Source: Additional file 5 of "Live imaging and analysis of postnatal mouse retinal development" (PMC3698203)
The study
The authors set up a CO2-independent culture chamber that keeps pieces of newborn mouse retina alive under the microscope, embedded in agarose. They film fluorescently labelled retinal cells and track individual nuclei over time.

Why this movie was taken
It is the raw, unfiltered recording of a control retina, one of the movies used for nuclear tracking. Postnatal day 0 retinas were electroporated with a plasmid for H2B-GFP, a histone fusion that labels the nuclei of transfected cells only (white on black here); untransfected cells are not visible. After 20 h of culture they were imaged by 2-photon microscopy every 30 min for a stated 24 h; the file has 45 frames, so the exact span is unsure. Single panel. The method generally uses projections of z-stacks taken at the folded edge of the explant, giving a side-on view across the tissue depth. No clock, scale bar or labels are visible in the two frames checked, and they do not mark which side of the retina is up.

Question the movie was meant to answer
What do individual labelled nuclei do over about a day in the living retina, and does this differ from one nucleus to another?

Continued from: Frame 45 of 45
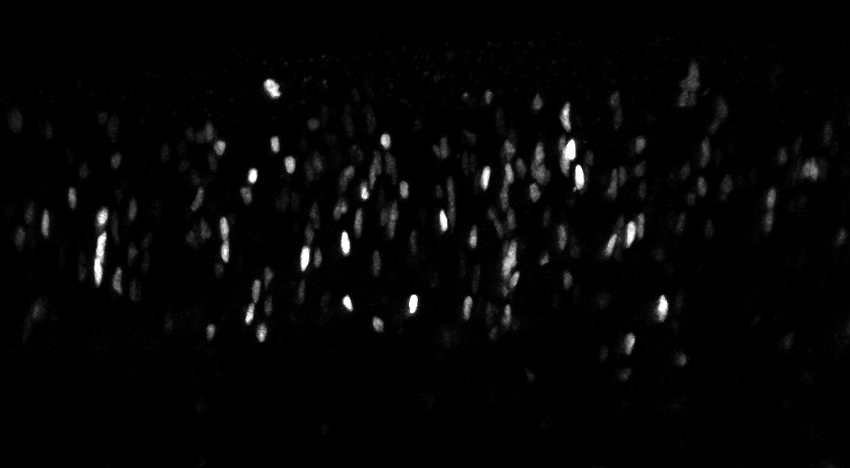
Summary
The newborn retina is a crowded neuroblastic epithelium in which progenitor nuclei shuttle along the tissue depth with the cell cycle, while newborn neurons settle into layers. At 30 min per frame, the 45 frames span about 22 h. H2B-GFP nuclei, mostly elongated radially, moved apically and basally in bursts separated by rests, some covering more than their own length in one interval. Close neighbours exchanged order and the field barely shifted, so drift cannot explain the motion.

Divisions run through much of the recording. Two faint progenitors climbed to the upper edge, rounded and split at 8 and 9 h, a brighter one at 14 h, another at 17 h, and three between about 18.5 and 19.5 h. A very faint one probably split after 19 h, and a possible mitotic figure appears at 22 h. Most divided at the upper edge, which identifies it as apical. Where signal could be measured cleanly, each daughter carried about half of the mother's H2B-GFP. Several sister pairs left the edge one after the other, the leader falling up to about three and a half nuclear lengths within 30 min. One beaded nucleus shrinking to a small round body at 4.5–5.5 h is a probable death. In the zebrafish retina, actomyosin drives the apical run [PMC2791877]; the motor was not tested here.

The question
The movie answers this partly. It clearly shows that individual nuclei differ: over a few hours some rest, some climb, some sink and a few divide at the apical edge. Opposed movement of neighbours in frames 4, 7, 10 and 20 shows this best. Frames 14–24 and 24–32 each show an apical run, division and basal return; frames 35–45 add further divisions. The movie does not show why nuclei differ. H2B-GFP cannot separate progenitors from young neurons: neonatal mouse rod nuclei also make dynein-driven apical bursts after leaving the cycle [PMC8356022], so a climb without a division is ambiguous. The 30-min gaps and overlap in projection break some tracks, daughter fates are unknown, and death cannot be confirmed without a marker.

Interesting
First, sisters return basally at different times, seen at 9–11.5, 14–15 and 18.5–20.5 h. The leader may inherit more of the basal process, or may simply find the first free gap. I am fairly confident of the delay, unsure of its cause. Image divisions every 2–3 min with a membrane label, then follow each daughter's fate.

Second, nuclei taper and lengthen as they pass neighbours, then sometimes shorten. Crowding may shape the stop-and-go motion, and in the zebrafish retina it is linked to basalward drift [PMC7538155]. I am fairly sure of the deformation, unsure of the cause. Perturb myosin II, dynein 1 or lamin levels and compare climbs that do and do not end in division.

Third, deep nuclei largely vanish late: about 12–25 are detectable below the band until frame 31, five or fewer from frame 38. The signal falls most deep in the tissue, less in the band and little near the edge, which suggests lost light or focus with depth. Confidence in biological loss is low. Use deeper stacks, a live caspase reporter and unimaged control explants.

